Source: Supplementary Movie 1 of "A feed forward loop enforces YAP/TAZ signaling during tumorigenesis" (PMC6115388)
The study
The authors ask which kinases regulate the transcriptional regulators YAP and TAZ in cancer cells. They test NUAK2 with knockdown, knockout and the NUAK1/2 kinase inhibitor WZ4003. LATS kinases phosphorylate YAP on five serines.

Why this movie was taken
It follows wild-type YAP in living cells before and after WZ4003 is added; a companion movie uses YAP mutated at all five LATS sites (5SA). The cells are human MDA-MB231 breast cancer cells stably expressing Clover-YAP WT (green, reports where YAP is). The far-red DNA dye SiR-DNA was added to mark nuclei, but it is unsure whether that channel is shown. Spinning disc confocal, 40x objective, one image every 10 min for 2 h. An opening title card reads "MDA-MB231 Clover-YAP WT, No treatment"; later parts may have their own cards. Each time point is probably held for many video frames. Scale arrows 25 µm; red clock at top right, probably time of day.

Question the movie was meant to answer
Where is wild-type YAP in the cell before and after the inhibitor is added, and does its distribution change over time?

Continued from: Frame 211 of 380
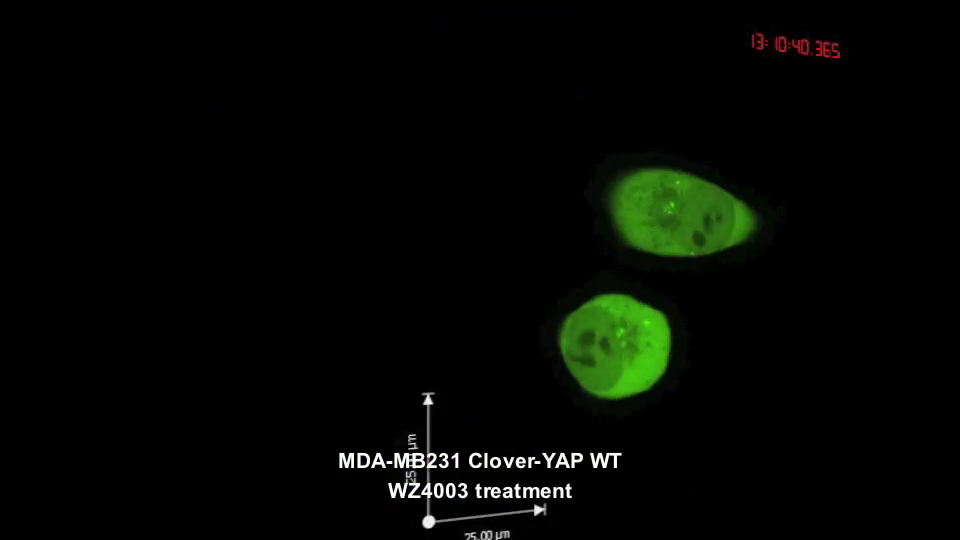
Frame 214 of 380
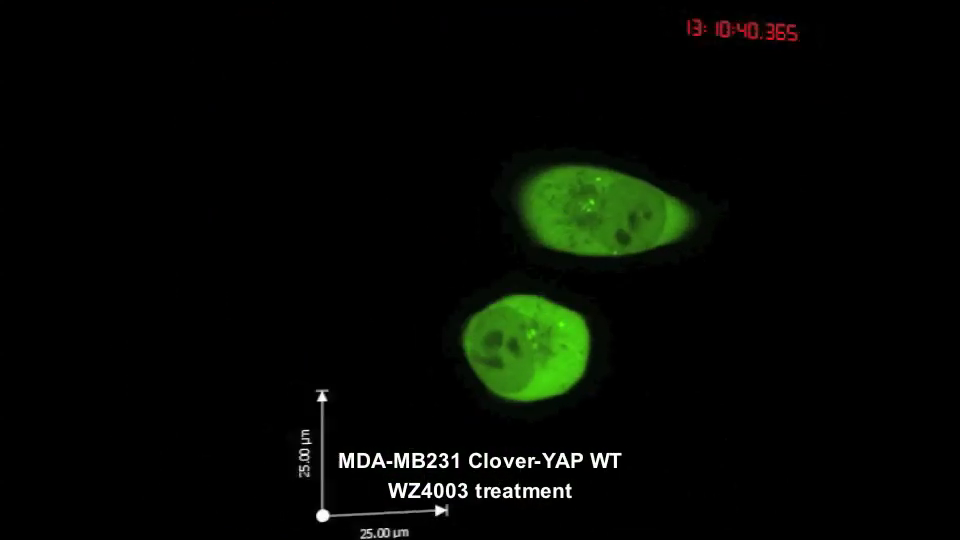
YAP has not moved, because this is still the first image under the WZ4003 label: the clock holds at 13:10:40, and both cells keep the same nucleoli, perinuclear dots and step in Clover-YAP at the nuclear envelope. The cells only seem to widen as the title transition ends, so this is not spreading. The lower cell is slightly broader and less round than I described.

The flatter view shows that the two nuclei hold similar Clover-YAP levels, while the lower cell's cytoplasm is clearly brighter. Its stronger nuclear deficit therefore seems to reflect more YAP in the cytoplasm rather than an emptier nucleus. Cytoplasmic anchoring, for example by 14-3-3 after LATS phosphorylation, could hold that extra protein, although a thicker cell could give the same pattern. If NUAK inhibition is still taking effect, the nuclear signal should fall relative to the cytoplasm in both cells, despite their different starting ratios.

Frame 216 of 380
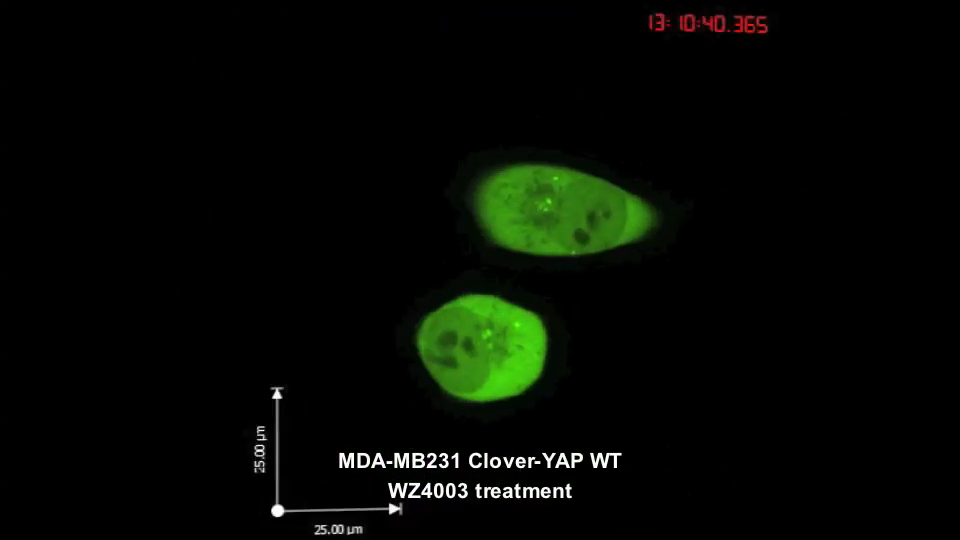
YAP's distribution has not changed, because the clock still holds at 13:10:40 and the cells' apparent drift is the title transition settling, not migration. Both cells keep the same nucleoli, perinuclear dots and Clover-YAP step at the nuclear envelope, so this view says nothing yet about the inhibitor's kinetics.

The upper cell does offer a useful check on that step. Its nucleus spans most of the cell's width, leaving a small cap of cytoplasm at the tapered end. That cap is probably thin, as its blurred margin suggests, yet it holds more Clover-YAP than the adjoining nucleus. Greater cytoplasmic thickness therefore probably does not explain this cell's deficit, which fits a real concentration difference maintained by export or cytoplasmic anchoring. Whether NUAK inhibition created that difference remains open, since no untreated image of these two cells has been shown.

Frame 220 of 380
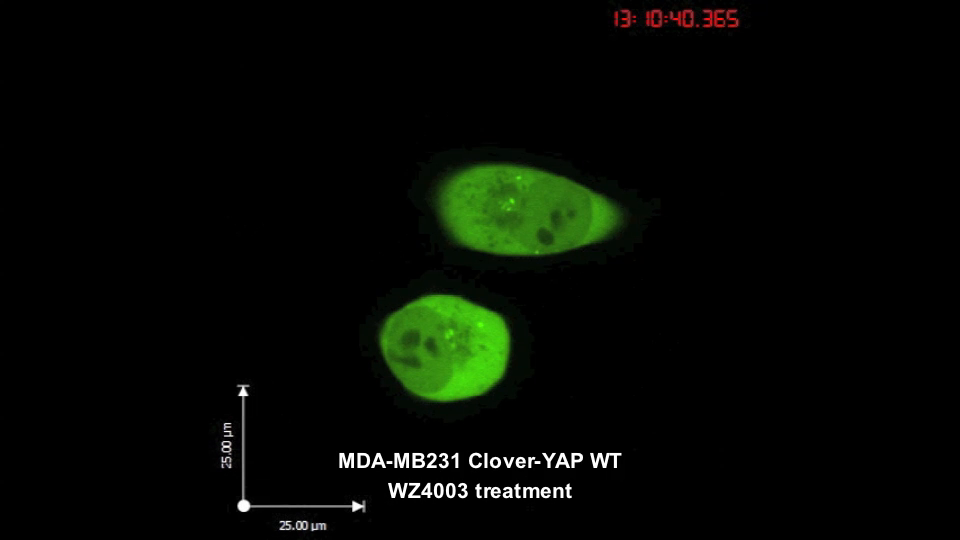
YAP's distribution has not changed, because the clock still holds at 13:10:40 and both cells slide together with the scale as the title transition settles. Each keeps its Clover-YAP step at the nuclear envelope, so the inhibitor's kinetics remain unsampled.

The steadier view does clarify where the dots sit in cells without visible neighbours. Most cluster beside the nucleus; in the upper cell they lie within a darker patch where crowded organelles, perhaps Golgi and vesicles around the centrosome, probably exclude soluble YAP. Neither cell has a row of dots along its edge like those at contacts in the untreated group. That fits a junction-associated pool that needs a neighbour, with the perinuclear dots probably a separate pool on or in endosomes or lysosomes, or aggregates. Since contact and treatment both differ between the recordings, this contrast cannot be credited to NUAK inhibition.

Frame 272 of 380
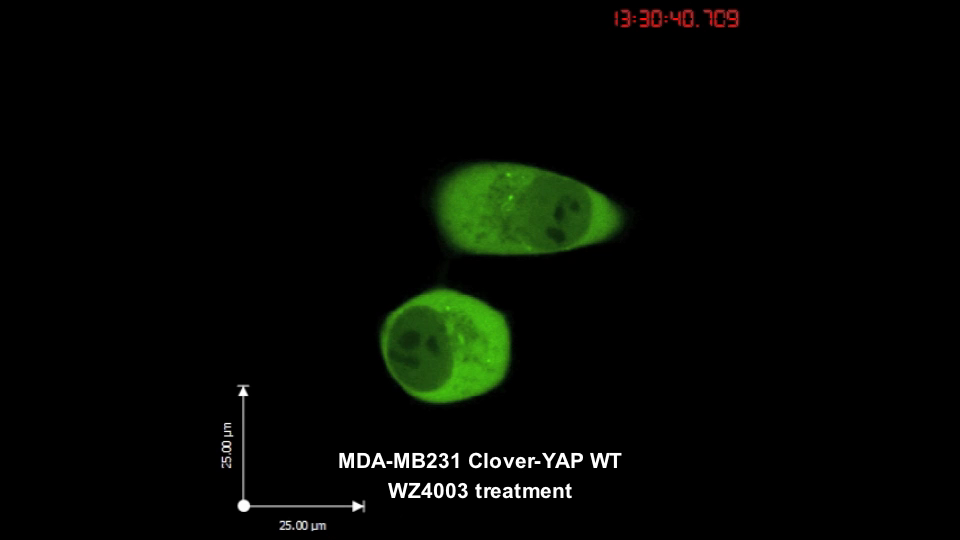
Both cells are now clearing YAP from their nuclei. Clover-YAP falls there at 13:20 and again by 13:30, by about 40% in the lower nucleus and about 30% in the upper, while the cytoplasm dims by no more than about 15% in the lower cell and hardly at all in the upper. The step at the nuclear envelope therefore deepens in both, from about 0.7 to 0.5 of the cytoplasm in the lower cell and from about 0.8 to 0.6–0.7 in the upper. This is the shared, progressive shift that 110 minutes of untreated recording lacked, and it fits NUAK inhibition. Bleaching alone should not deplete the nucleus selectively. A small focal change may add contrast, but the nucleoli were already clear at 13:10.

Such a shift probably means that export now outpaces import or that cytoplasmic anchoring has strengthened, perhaps through LATS phosphorylation and 14-3-3. The speed is plausible: in other MDA-MB-231 cells, GFP-tagged endogenous YAP exchanges rapidly between nucleus and cytoplasm, faster than in untransformed breast cells (PMC7486942). The cytoplasm does not visibly brighten, so some nuclear degradation remains possible. Both cells nearly keep their outlines, making overall rounding an unlikely cause, though actomyosin tension could fall without a shape change. Some dots move or vanish between images, favouring mobile vesicles over fixed aggregates, and a faint strand, perhaps a thin protrusion, now seems to span the gap between the cells.

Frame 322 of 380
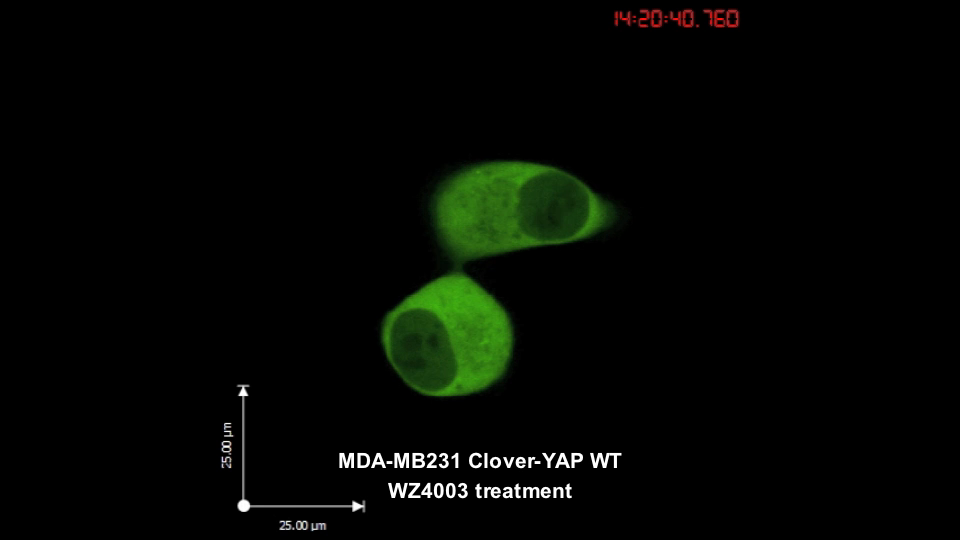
Both cells settle YAP at a new, more cytoplasmic balance. Clover-YAP continues to leave both nuclei, levelling off by about 13:40 in the lower cell and by about 13:50–14:00 in the upper, then changes little through 14:20, as expected when import and export settle. Each nucleus ends near half of its cytoplasmic level, so a real pool probably remains inside. Nucleoli become hard to see because the nucleoplasm dims, but they stay darker than it by about the same proportion, which also argues against complete emptying. The envelope stays sharp, so defocus cannot explain the fall. The cytoplasm also dims by roughly 15% in both cells, which bleaching, degradation or a change of plane could cause. Most perinuclear dots fade too, perhaps by dispersing or leaving the focal plane.

The faint strand thickens into a bridge as the lower cell draws to a peak toward its neighbour by 14:10. It could be a protrusion or a persistent link from division. In other cells, NUAK promotes myosin activity by restraining its phosphatase (PMC3969223), but this reshaping suggests that force generation is not abolished. Since YAP left the nuclei before the bridge thickened, new contact probably did not trigger the exit.

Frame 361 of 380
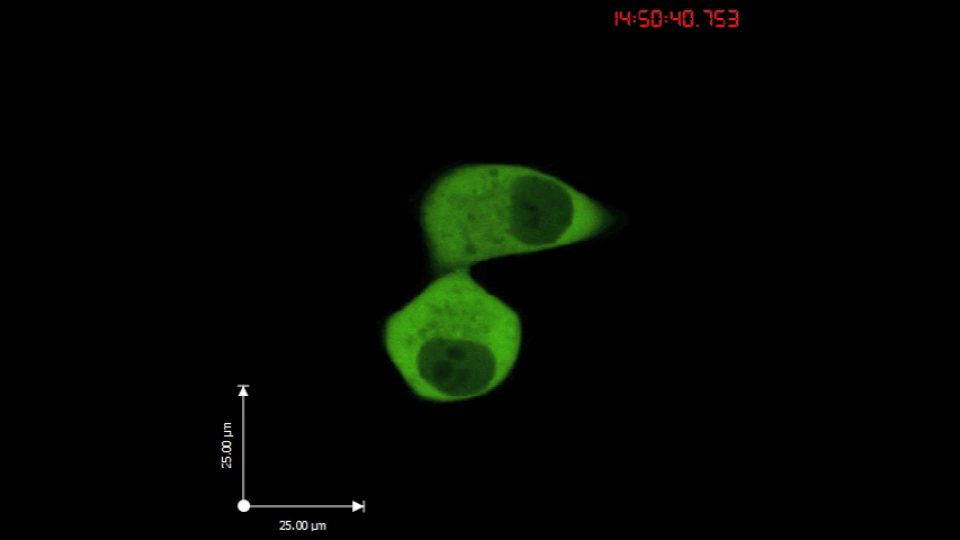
Both cells hold YAP at its new, more cytoplasmic balance: from 14:20 to 14:50 neither nucleus regains Clover-YAP, each stays near half of its cytoplasmic level, and the step at the envelope stays sharp. Both cells dim together at 14:30 and brighten again by 14:40, in nucleus and cytoplasm alike, which favours focus or illumination over steady bleaching or degradation. Nucleoli remain darker than the nucleoplasm, in line with a persisting nuclear pool.

The lower cell reorganises inside. Between 14:20 and 14:30 its nucleus shifts about 7–8 µm from the cell's flank to the side away from the bridge, deeply notched on the way, and by 14:40 it settles as a broad oval there, while organelle-rich cytoplasm faces the neighbour. Cytoskeletal forces probably move and reshape it, yet YAP does not return, so export or cytoplasmic anchoring seems to outweigh any mechanical push inward. A dark round compartment about 3 µm across also appears in this cell at 14:30, lies beside the nucleus at 14:40 and is faint at 14:50. It excludes YAP and is probably a vacuole or macropinosome.

The shared, sustained exit supports NUAK activity helping keep YAP nuclear. But these are two different cells from the baseline group, without a matched vehicle control, and the 5SA mutant must show whether LATS sites are required.

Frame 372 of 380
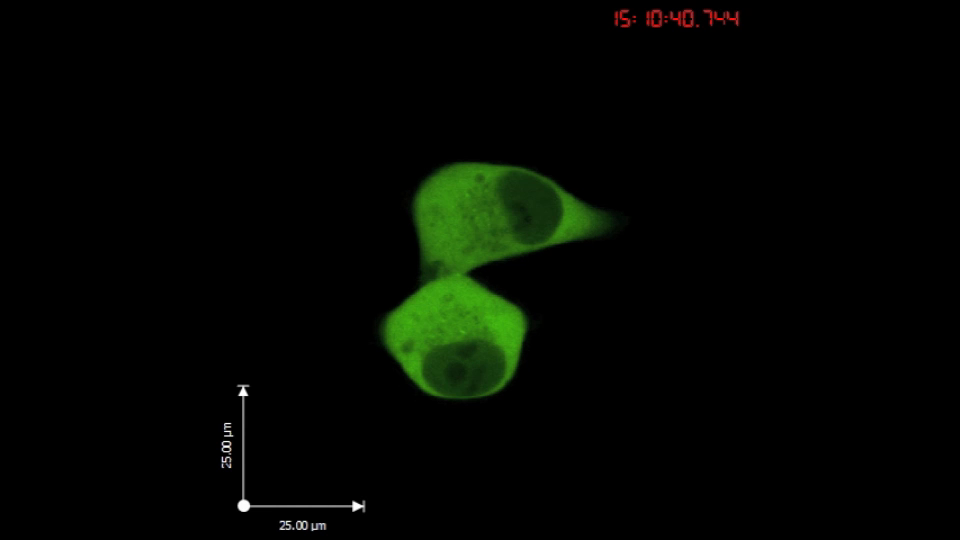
YAP stays at its lowered nuclear level to the end of the two-hour treated record (15:10). Neither nucleus regains Clover-YAP, and each remains at about half of its cytoplasm, so export and cytoplasmic anchoring still hold down the nuclear pool. About 70 minutes with little net change suggests a maintained new balance rather than a brief response to the drug, though without washout its reversibility is unknown. The cytoplasm is as bright as, or brighter than, at 14:20, which argues against steady loss of YAP from these cells.

The cells keep remodelling: by 15:00 the neck, about 3 µm wide, has become a contact about twice as broad, and the lower nucleus widens again by 15:10. A small Clover-YAP dot lies at this contact at both times, probably an early junctional pool, though a vesicle is possible. Dots are seen again beside the lower nucleus and, by 15:10, within the upper cell's organelle-rich region; they may have moved into focus or re-formed. The dark round compartment in the lower cell is distinct again at 15:00, deeper in the cytoplasm, and closer to the margin at 15:10. That recurrence fits a mobile YAP-excluding vacuole, or several that come and go from the focal plane.

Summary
YAP drives growth genes only inside the nucleus, and its position reflects import balanced against export, cytoplasmic anchoring and, in other work, LATS phosphorylation. In four untreated, connected cells (10:38–12:28), Clover-YAP stayed mildly cytoplasmic, with nuclei mostly at 75–90% of the nearby cytoplasm. No shared shift occurred, although the cells pushed out ruffles, lengthened one contact and pulled another apart from about 11:28. YAP dots lined the contacts, and scattered dots came and went.

Two different, separate cells then appeared under the WZ4003 label at 13:10, starting close to the untreated range (nuclei at about 70–80% of the cytoplasm). Both nuclei lost YAP by 13:20 and 13:30, levelling off by about 13:40 in one cell and 13:50–14:00 in the other, then stayed near half of the cytoplasmic level to 15:10. The cytoplasm dimmed much less and partly recovered. Export or anchoring therefore probably gained over import until a new balance was reached, with a nuclear pool remaining; some nuclear degradation is possible. Meanwhile the cells built a bridge that broadened into a contact by 15:00, and one nucleus moved to the side away from it, without YAP returning to either nucleus.

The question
The movie answers this partly. Before the inhibitor, wild-type YAP occupies both compartments, slightly favouring the cytoplasm, with no consistent trend over 110 minutes (frames 27–202). Under the WZ4003 label it leaves both nuclei within roughly 50 minutes of the first image, the nuclear-to-cytoplasmic ratio falling from about 0.7–0.8 to about 0.5, and stays there (frames 211–372; compare 216 with 372). The change within each treated cell is clear. Attributing it to NUAK inhibition is less secure: the treated cells are different, fewer, rounder and initially separate, the moment of drug addition is not shown, and there is no matched vehicle control. The 5SA companion movie supports a need for the LATS sites: under the same drug label, YAP without them shows no comparable clearing over about two hours. But it too switches to different, more spread cells, and untreated 5SA cells already show a mild nuclear deficit, so LATS phosphorylation may explain the drug response better than the resting lean.

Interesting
First, YAP dots form rows along untreated contacts and follow one as it lengthens (by 11:58), and a small dot lies at the treated cells' new contact. A junctional pool, perhaps bound to angiomotin or α-catenin, is likely; I am moderately sure. Scattered dots also occur in 5SA cells, so at least that pool does not need the LATS sites. Co-imaging a junction marker with endosome markers, at seconds-scale sampling, would separate junctions from vesicles.

Second, as the treated cells join, the lower cell's nucleus shifts about 7–8 µm within 10 minutes to lie away from its neighbour, with organelle-rich cytoplasm facing the contact. Contact may be polarising the cell, but one cell makes this tentative. Centrosome and Golgi markers in many joining pairs, with and without microtubule disruption, would test it.

Third, the treated cells show no obvious ruffles, unlike the untreated group, yet still build a bridge. The 5SA companion hints at the same: untreated cells carry thick ruffles, while treated ones, although spread, show mostly thin veils and slender extensions. NUAK inhibition might suppress ruffling while sparing other protrusion, independently of YAP's LATS sites; elsewhere WZ4003 slows fibroblast migration (PMC3969223). I am still unsure, because each comparison uses different cells. Imaging actin and myosin in the same cells before and after drug, alongside vehicle and NUAK2 knockout, would test this.

